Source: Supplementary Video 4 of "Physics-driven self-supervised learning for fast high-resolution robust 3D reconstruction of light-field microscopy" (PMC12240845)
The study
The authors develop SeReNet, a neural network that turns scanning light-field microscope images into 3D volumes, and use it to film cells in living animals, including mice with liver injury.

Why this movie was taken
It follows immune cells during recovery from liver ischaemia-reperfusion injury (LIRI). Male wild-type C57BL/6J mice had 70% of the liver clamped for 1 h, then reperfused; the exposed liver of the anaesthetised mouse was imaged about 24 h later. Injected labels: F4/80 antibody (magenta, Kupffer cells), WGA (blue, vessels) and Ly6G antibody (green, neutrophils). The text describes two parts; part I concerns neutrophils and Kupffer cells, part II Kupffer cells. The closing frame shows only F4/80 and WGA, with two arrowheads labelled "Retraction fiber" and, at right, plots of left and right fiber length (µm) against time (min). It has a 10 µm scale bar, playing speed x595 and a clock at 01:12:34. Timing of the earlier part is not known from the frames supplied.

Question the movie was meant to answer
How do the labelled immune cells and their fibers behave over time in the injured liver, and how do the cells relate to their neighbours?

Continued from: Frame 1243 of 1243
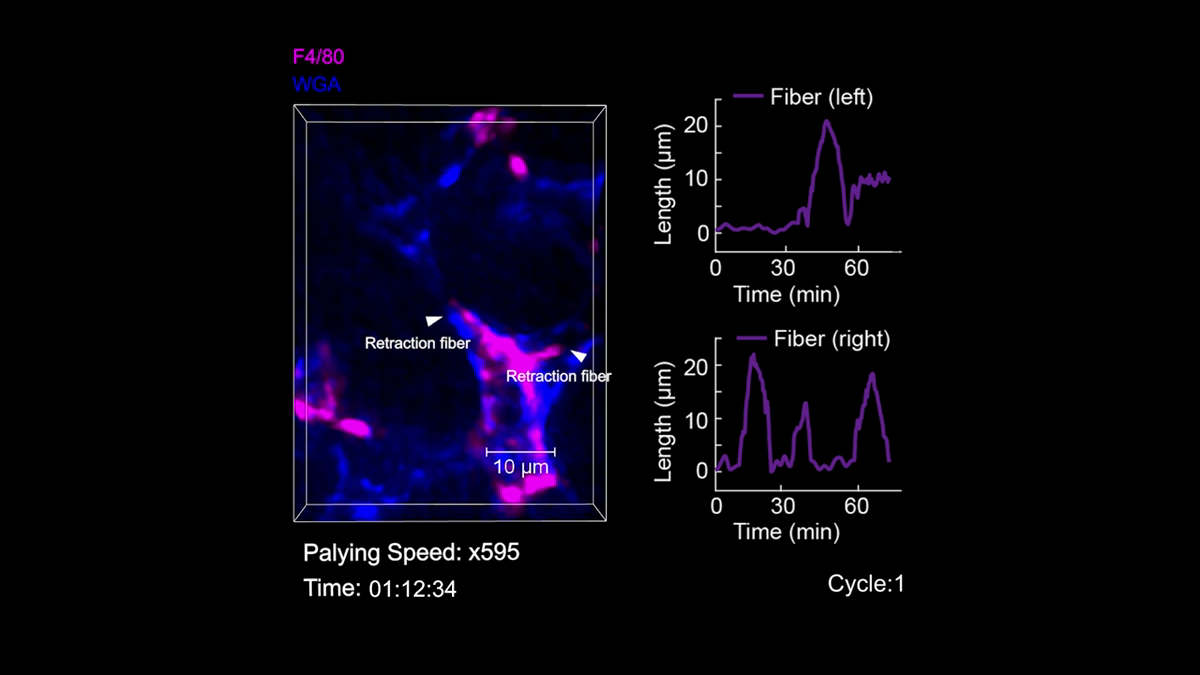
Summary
Kupffer cells line liver sinusoids as resident macrophages, and neutrophils crawl past them along the same walls. In part I, a Ly6G-labelled neutrophil beside a Kupffer cell stretches, then moves off along the vessel, and an F4/80-labelled strand extends in its path. Between 00:04:20 and 00:11:44 the neutrophil's rear goes from about 10 to 42 µm from the Kupffer junction, roughly 4 µm/min; the strand ends near 46 µm. The plotted length follows a different course, near 19 µm for about 5 min, 39 µm by 10 min and 49 µm at the end, so it probably measures only part of the strand at first. By about 00:15:34 the neutrophil has left a Ly6G-bright spot, labelled a migrasome, on a neighbouring F4/80-positive tip; its body then shrinks and blurs out of view.

In part II, a Kupffer cell shifts its mass between sinusoid branches by about 00:06:35, then holds the junction. Its right process peaks at about 22, 13 and 18 µm, near 16, 38 and 66 min, collapsing each time. Its left process reaches 21 µm near 47 min, retracts, and regrows to hold near 10 µm. Actin-driven extension and contractile withdrawal probably explain this cycling, but neither was labelled.

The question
The movie answers this partly. Fiber behaviour is clear in outline: one long extension with the departing neutrophil (frames 157–415, replayed to 601), then repeated growth and withdrawal from one Kupffer cell (874–1018, replayed 1084–1243). The relation to neighbours is less clear. Neutrophil and Kupffer cell lie in close apposition, and Ly6G-bright material stays on a Kupffer tip (415, 601). The Kupffer process comes within about 1–2 µm of its neighbour in projection (1096), but contact is unproven. Pulling, signalling, uptake and repair are not shown. Without an uninjured liver for comparison, nothing here can be attributed to LIRI; elsewhere, Kupffer cells in uninjured mice also move protrusions actively around a static body (PMC9525399).

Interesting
1. The Kupffer body does not retreat as its fibers lengthen (874, 1084, 1132), so they may be exploratory protrusions rather than classical retraction fibers. Moderately confident: the body moves under 2 µm while the first process grows, but depth drift and unlabelled pulling cells remain possible. Test: image an actin reporter in Kupffer cells together with Ly6G, and inhibit Arp2/3 or myosin II.

2. The right process peaks at intervals of about 22 and 28 min, and the body thins when both processes are out. This could reflect a contractility rhythm or a shared membrane supply. Low confidence: three peaks, one cell. Test: film many cells for several hours with a membrane reporter, tracking process length and body volume.

3. Part I's fiber carries F4/80, whereas the labelled migrasome carries Ly6G and lies on another Kupffer tip. Strand and spot may therefore come from different cells, one drawn out and one shed. The strand also does not recoil after the neutrophil is gone (415), so the wall probably holds it. Fairly confident about the labels, less about origin. Test: use genetic membrane reporters of different colours in each cell type, a tetraspanin-4 marker for migrasomes, and an acid-sensitive dye for uptake.

